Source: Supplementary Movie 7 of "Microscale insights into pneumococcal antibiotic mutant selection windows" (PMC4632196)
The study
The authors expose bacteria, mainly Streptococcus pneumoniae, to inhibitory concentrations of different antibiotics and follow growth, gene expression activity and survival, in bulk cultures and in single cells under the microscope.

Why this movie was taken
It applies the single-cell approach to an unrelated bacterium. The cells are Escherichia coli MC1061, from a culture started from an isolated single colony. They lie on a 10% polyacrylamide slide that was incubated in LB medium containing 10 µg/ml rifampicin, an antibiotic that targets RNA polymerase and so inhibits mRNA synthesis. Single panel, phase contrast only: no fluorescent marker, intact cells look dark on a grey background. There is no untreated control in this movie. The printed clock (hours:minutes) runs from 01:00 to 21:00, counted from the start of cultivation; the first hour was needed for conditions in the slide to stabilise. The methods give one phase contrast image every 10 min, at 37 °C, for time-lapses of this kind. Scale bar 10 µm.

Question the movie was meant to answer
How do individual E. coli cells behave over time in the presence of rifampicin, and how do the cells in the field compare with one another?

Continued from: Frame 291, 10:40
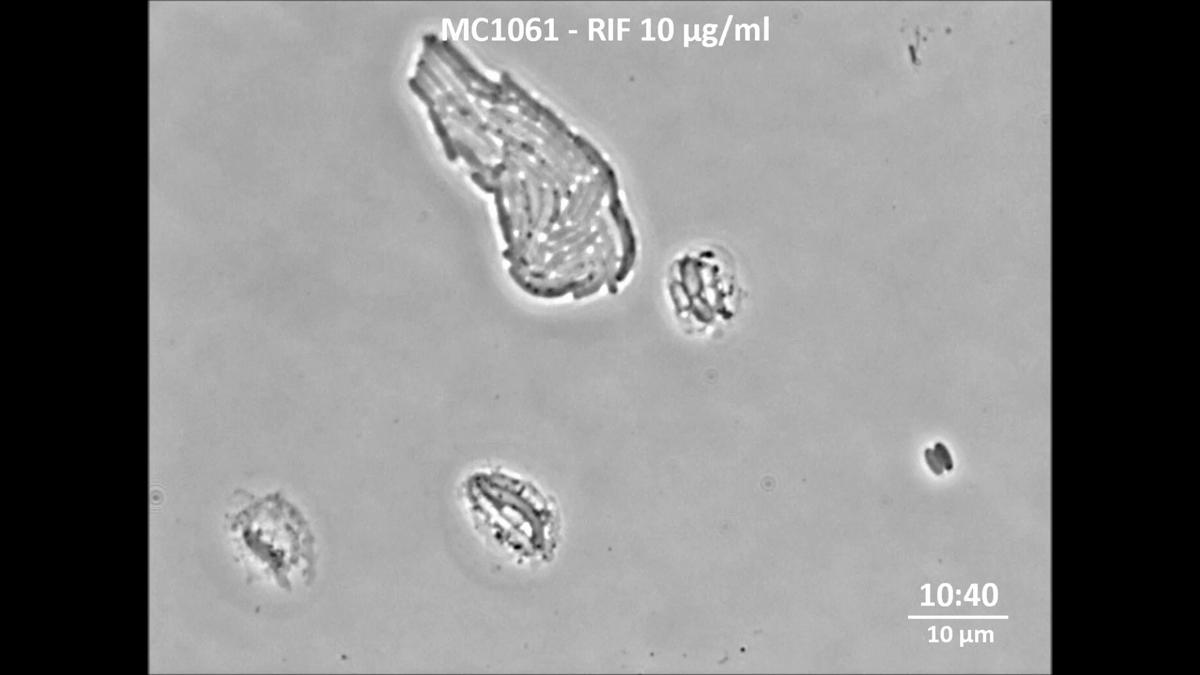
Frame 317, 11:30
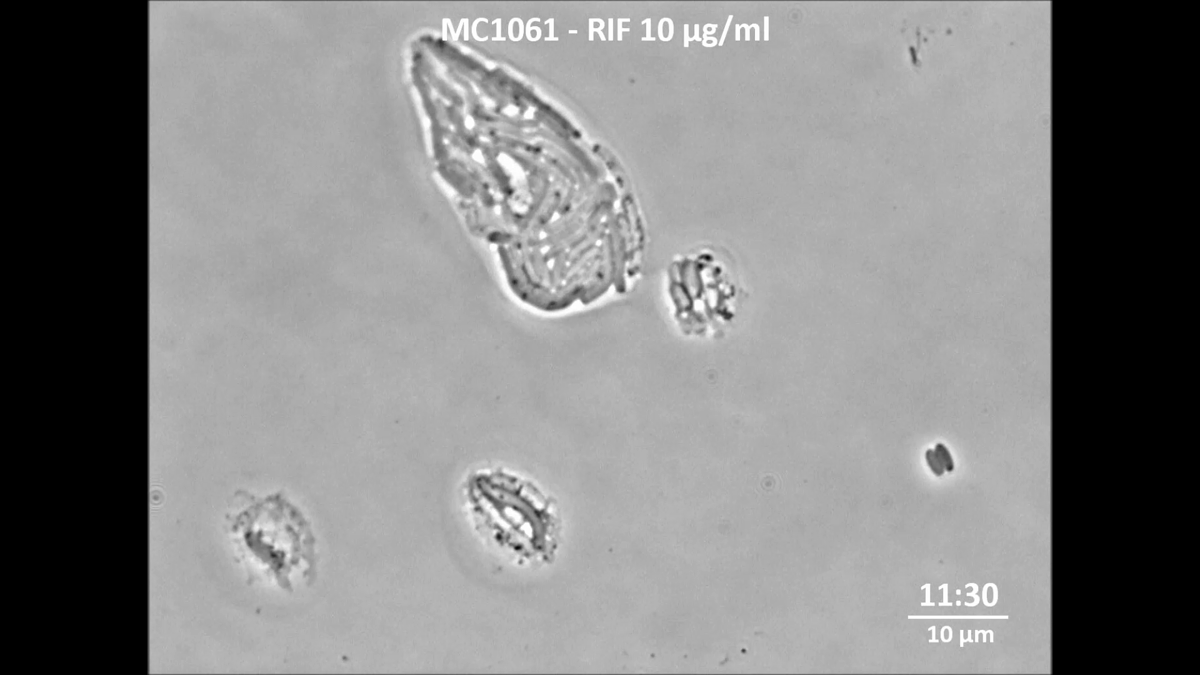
Some descendants of the solitary cell are now dying. Between 11:00 and 11:10 the flank row nearest the dead colony changes from smooth, dark rods into pale envelopes holding dark granules, so those cells have probably leaked cytoplasm while some protein stayed condensed inside. Cells on the opposite, concave flank fade to ghosts by 11:20. An inner gap opens there by 11:00, enlarges, then narrows as rods shift into it; cell loss or buckling could have opened it.

The rest keep growing: the colony gains about a fifth in area, filling out at its waist while staying near 32 µm long. The dark spots that multiplied before this may have been an early sign of damage.

Lysis after nearly seven hours of growth weakens the case for full *rpoB* resistance. Partial tolerance fits better, though crowding stress, nutrient depletion or the slide itself could kill even resistant cells. Many rods still look intact. One remnant in the neighbouring dead colony abruptly pales between 11:20 and 11:30. In the pair, which still does not grow, the pale cell continues to regain contrast.

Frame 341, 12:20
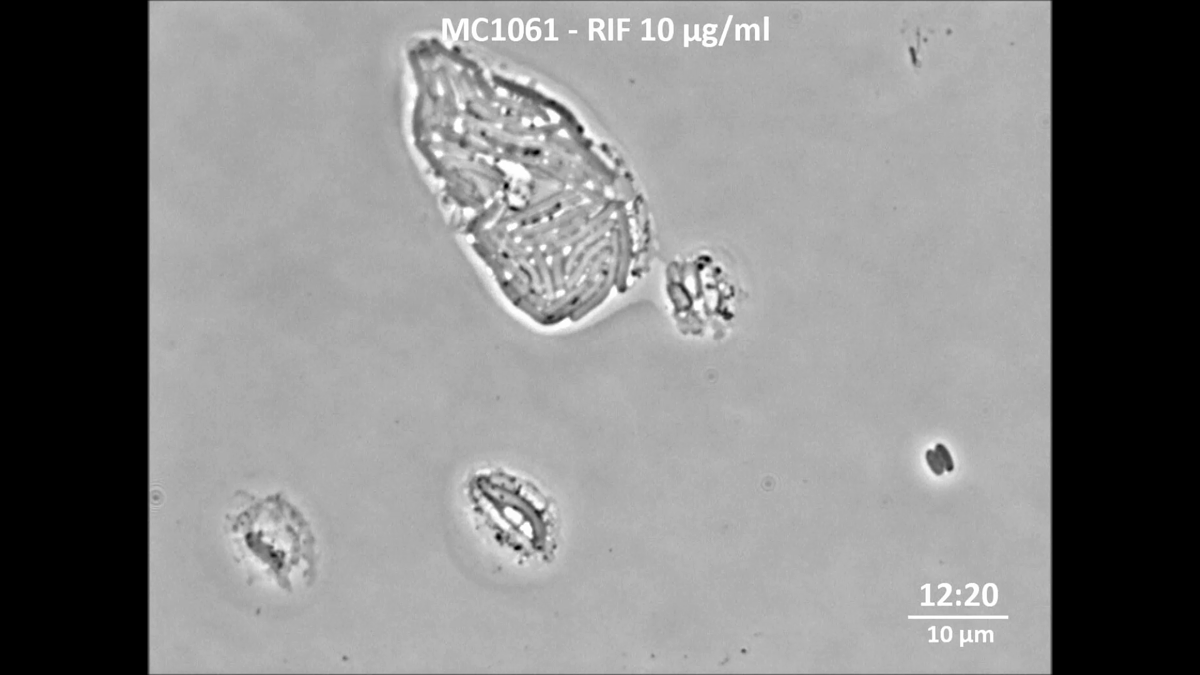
Most descendants of the solitary cell survive the first wave of lysis and keep growing. Over fifty minutes their colony gains roughly an eighth in area. It widens and fills in its concave waist, while its overall length changes little. The ghosts on both flanks remain, and one more stretch of outer cells, near the far tip, pales abruptly at 11:40 and is an empty outline by 12:00, but pale rods do not spread inward from these places. Death so far is patchy, which fits local weakness or mechanical stress better than a uniform collapse under the drug.

Surviving rods push into available space. Rods behind the end tip swing across the colony axis by 11:50, and others crowd around the inner gap, which shrinks but keeps granular debris, making cell loss there more likely. Several inner rods contain paired dark granules yet keep their outlines, perhaps condensed protein in stressed cells.

From 11:40 a halo links this colony to its dead neighbour, probably a fluid film or deformed gel rather than cells. The old colonies do not change, and the pair does not grow.

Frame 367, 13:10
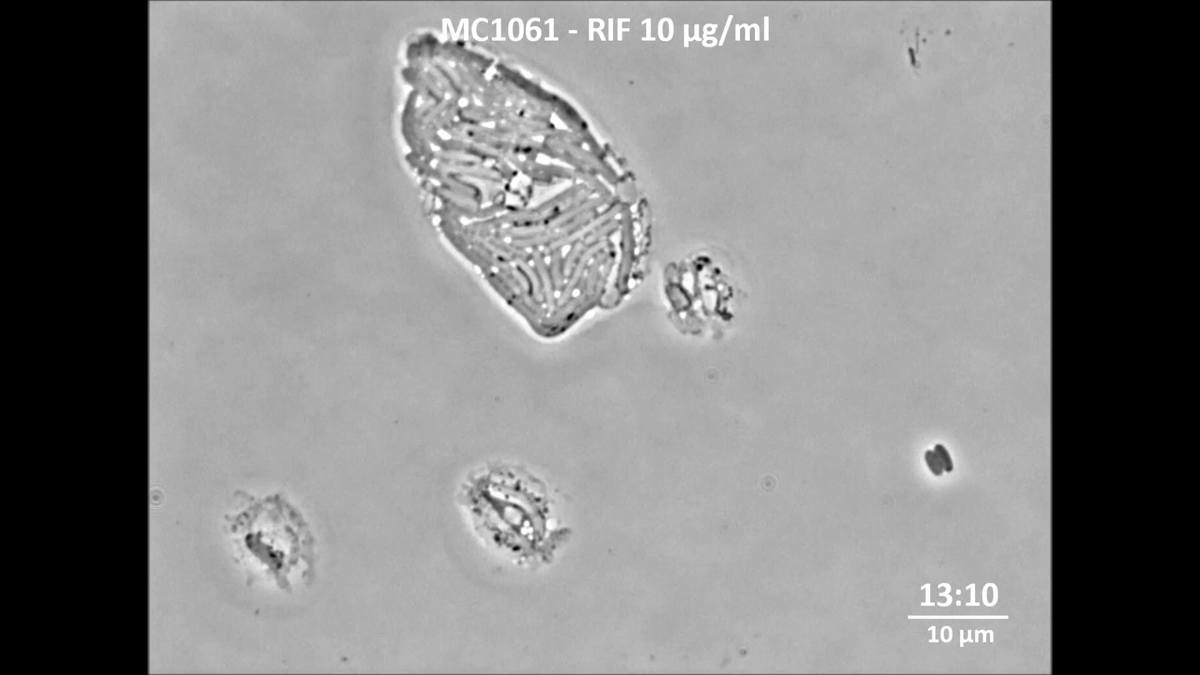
The surviving lineage keeps expanding while local gaps open inside it. Its colony gains about a seventh in area over fifty minutes, near 70 µm² an hour and much the same added area as in the preceding hours, as rods push out the former concave flank and crowd its far end, where individual poles protrude. Because the colony is larger each hour, a steady increment means slower growth per cell. Bright spaces keep about the same share of the colony, so most of the gain is cell mass rather than loosening, but single slits widen as neighbours push apart or fail. Nearest the dead colony, a slit opens beside a flank rod from 12:40, and a pale, rounded body sits at its end by 12:50, probably a failing cell. Most rods keep their outlines, so this is not wholesale lysis.

In the colony next to the one farthest from the pair, a curved rod persisted until 13:00, so calling that colony fully broken down was premature. By 13:10 the rod collapses and material spills past its flank, consistent with envelope rupture after hours without visible growth. The pair does not grow; its once-pale cell is now almost as dark as its partner, and the two cover slightly less area, as if they had lost water or condensed.

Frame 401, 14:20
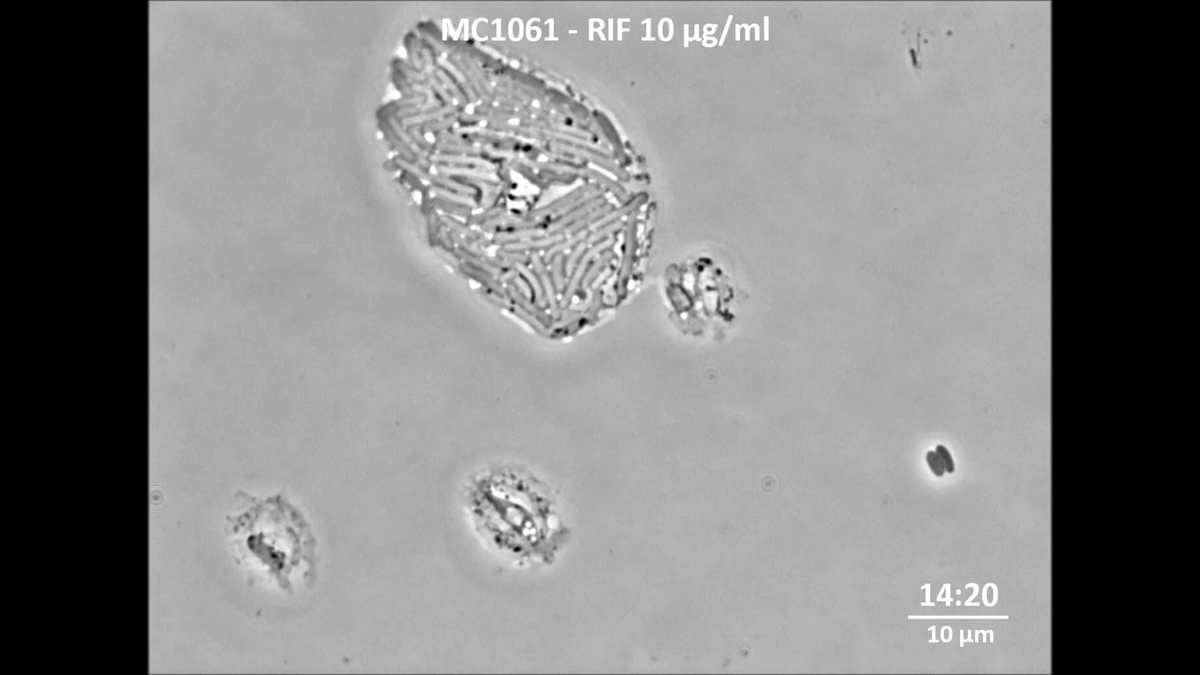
The surviving lineage is losing cells along its outer margin while rods elsewhere still push outward. The long dark row on the convex flank, intact at 13:20, is broken into pale, granule-bearing pieces by 13:30; by 14:20 these ghosts lie outside a new row of dark rods. A pale, swollen body farther along this flank fades between 13:30 and 14:00, and the pole of a neighbouring rod moves into its place, which fits a bulging cell that leaked and collapsed. As at 11:10, a row of neighbours fails within about ten minutes, perhaps because end-to-end siblings share a weakened wall or the same edge stress. Nutrient depletion or crowding would be expected to strike the core first, so this pattern argues somewhat against both.

Growth continues: the colony gains about a sixth in area over seventy minutes, again near 70 µm² an hour, mostly as rods fan out at the far end and opposite flank, where their poles now project. That flank's smooth outline breaks into separate rods. Inside, bright spaces do not take a larger share, so edge losses are being replaced without the pack coming apart. The debris-filled inner gap persists, most inner rods keep their outlines, and the dead colonies and the pair do not change.

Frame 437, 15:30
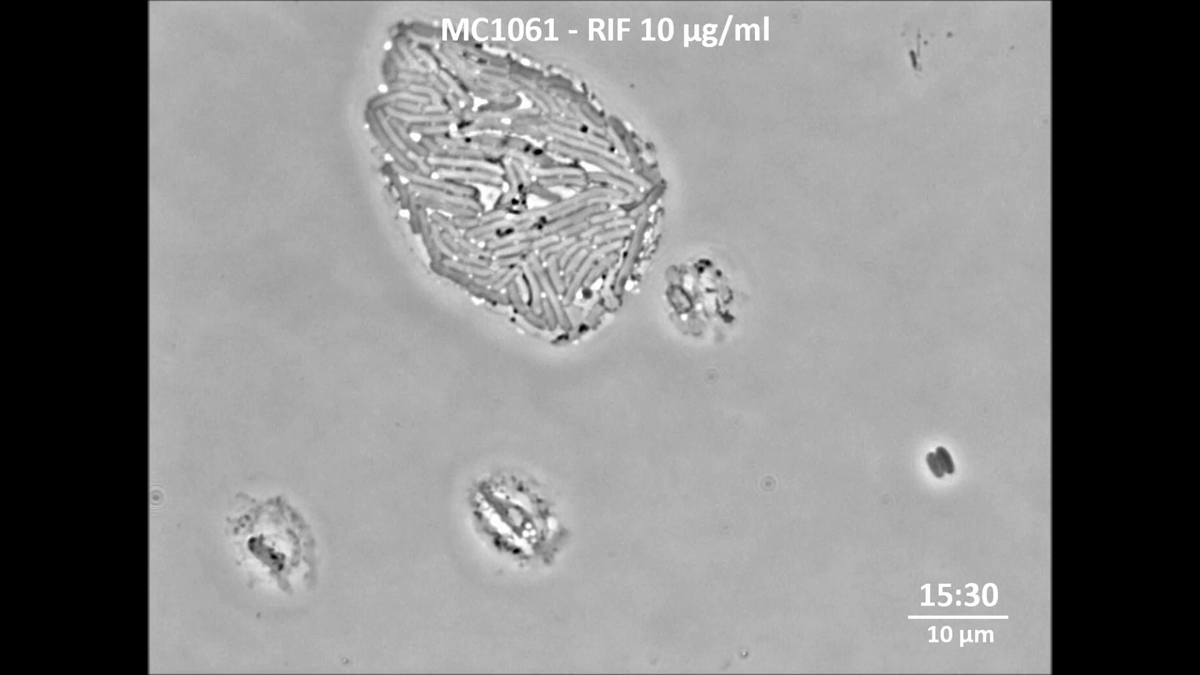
The surviving lineage is still making envelope and is reclaiming space left by dead cells. Its colony gains roughly an eighth in area over seventy minutes. The debris-filled inner gap changes little until about 15:00; rods then move into it, and by 15:30 they divide it into smaller spaces and crowd its dark granules together. The granules stay, so dead material is being compacted rather than visibly cleared.

Near the dead colony, rods from both halves converge on the margin and push one pole outward, turning a blunt flank into a point by 15:20. At the far end, files of rods lengthen and fill the notches between projecting poles. The pack tightens overall, with bright spaces shrinking from about 10% to 8% of its interior, so the rods are not generally shrinking or losing turgor, although a new gap opens around a curved rod in the upper half by 15:20.

No new row of cells clearly lyses, so death remains episodic. In the old colony next to the one farthest from the pair, a grey remnant gives way to a bright slit by 14:30, probably late breakdown. The pair stays intact and does not grow.

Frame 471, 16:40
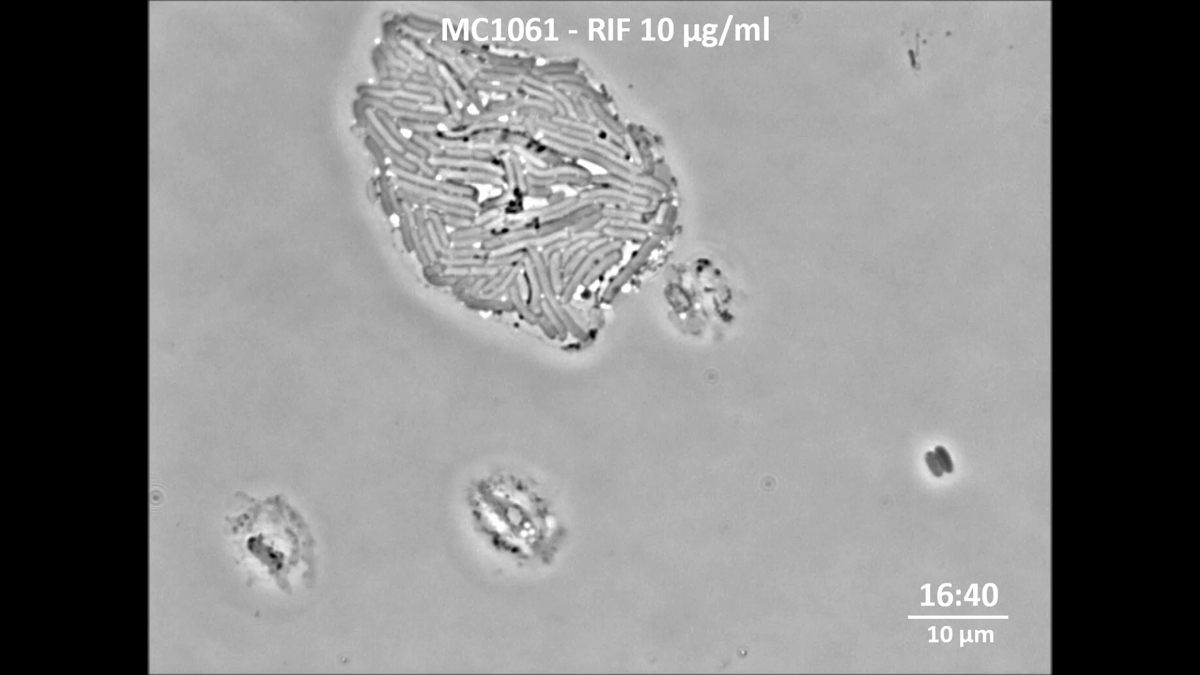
The surviving lineage is still elongating, slowly, nearly twelve hours after its first filmed division. Its colony gains about a tenth in area over seventy minutes, similar to the previous interval. The pointed margin near the dead colony broadens as more rods push in from behind: the pole that led the tip lies almost across the edge by 16:20, then becomes part of a rounded bulge. Continued envelope synthesis is probably driving this movement.

Growth also opens spaces. Beside the bulge, a dark flank row separates from its neighbours, and a slit containing granules widens from 16:00. The row's outward movement and loss of cells could both contribute; a pale, swollen remnant at its end is gone by 16:40.

The curved rod in the upper half loses its outline by about 16:00, leaving small fragments and bright gaps, so it has probably lysed. Death therefore reaches scattered inner cells as well as edge rows, which weakens an explanation based only on edge stress. Debris in the older inner gap remains, and the pair stays inert.

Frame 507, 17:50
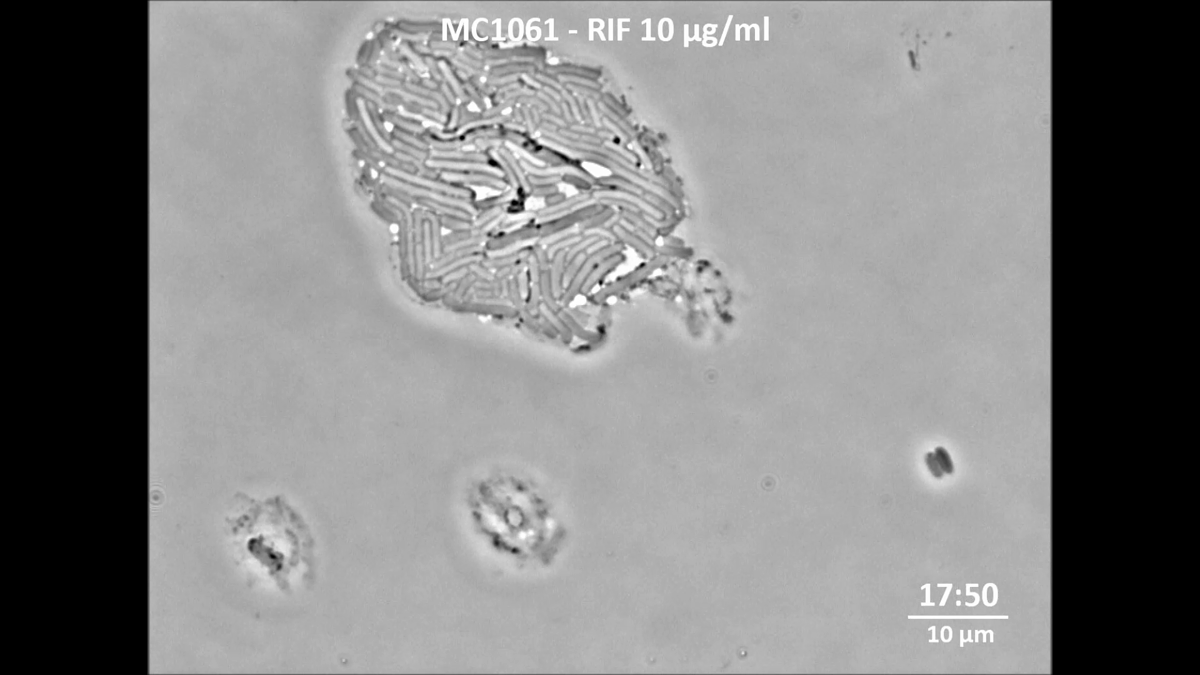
The surviving lineage is still elongating, and its expansion now carries living rods up to the remains of the dead colony. At the bulge, the dark flank row swings outward from about 17:10, and by 17:30 rods and granular material bridge the gap. The dead colony's last oval, outlined remnant shifts and is flattened among the granules between 17:20 and 17:30, probably pushed aside, though late breakdown would look similar. A bright, rounded space at the junction at 17:20 is gone by 17:30; it could be a bursting bleb or a gap that closed.

Growth adds about a tenth to the colony's area. Rods at the far end fill the notches between projecting poles, while inner rods near the bulge bend, as expected of elongation under compression. Death remains scattered: the flank row breaks into shorter pieces beside the persistent slit, and a swollen, granule-bearing remnant at its end is gone by 17:20. At the far end one inner rod turns jagged and bright at 17:40 and a slit opens between its neighbours by 17:50, so cells may be failing there too. The central debris stays trapped, and the pair remains intact and does not grow.

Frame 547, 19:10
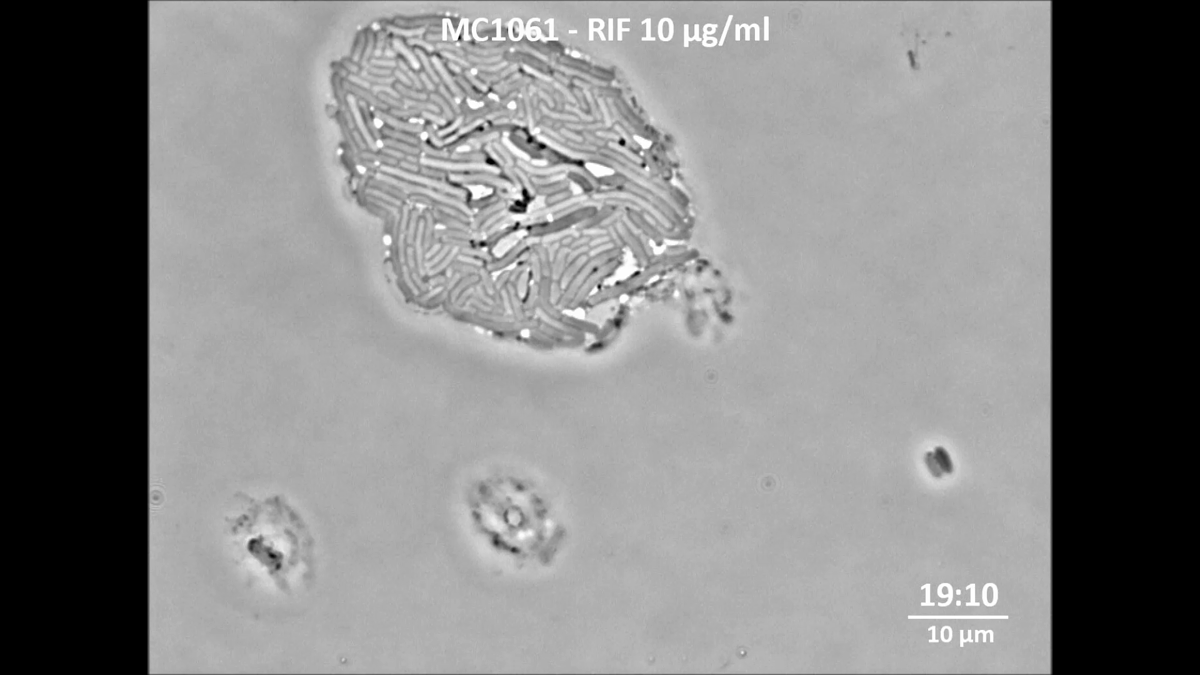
The surviving lineage is still elongating, and its growth keeps a steady lead over loss. Its colony gains roughly a tenth in area over eighty minutes, against a doubling in about an hour early on. Yet the area added, near 70 µm² an hour, has hardly changed for many hours, so expansion is close to linear: growth per unit of colony falls as the colony enlarges. Slow elongation, scattered death, overlap or nutrient depletion could all contribute; in soft agarose, smaller E. coli colonies grow at about the same rate throughout (PMC6180060). The margins on the far end and concave flank move outward by 1-2 µm, and a stack of parallel rods there bends and splays, as expected when elongating cells are compressed.

Inside, half of a long, dark rod beside the debris-filled gap turns pale and broad between 18:00 and 18:20, then narrows into an irregular space, probably because it lysed. The other half stays dark, so a completed septum probably separated two sister cells and stopped leakage from one emptying both. Farther in, a wide, dark body appears by 19:10; swelling or overlapping cells could explain it.

At the junction with the dead colony, a new gap opens by 19:00. The pair does not grow.

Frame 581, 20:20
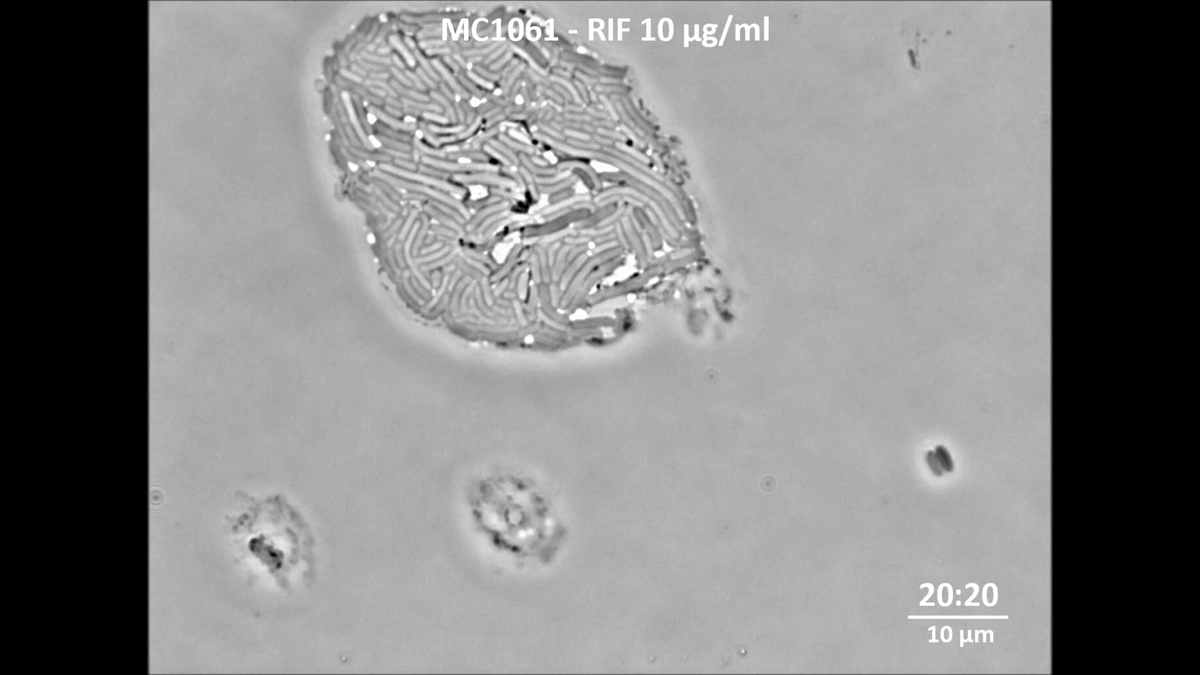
The surviving lineage is still elongating even as cells keep dying singly: its colony gains at least 8% in area over seventy minutes, much the same hourly increment as before. The wide, dark body left open at 19:10 was probably a failing cell rather than an overlap: it loses its contrast between 19:20 and 19:30, leaving a pale, broad outline that neighbouring rods then crowd into while granules remain along its edge. Turgor swelling a weakened wall until the cytoplasm leaked would fit, though the cause is not visible.

Growth elsewhere also drives rearrangement. The bent stack on the concave flank tilts and breaks up into differently angled, shorter rods, and the notch beside it fills, so the margin becomes smoother. Just beyond that notch, a thin line of granular material lies outside the advancing edge throughout, probably left by lost edge cells. The dark sister of the cell that lysed earlier stays intact beside the debris-filled gap, consistent with a sealed septum. The pair does not grow.

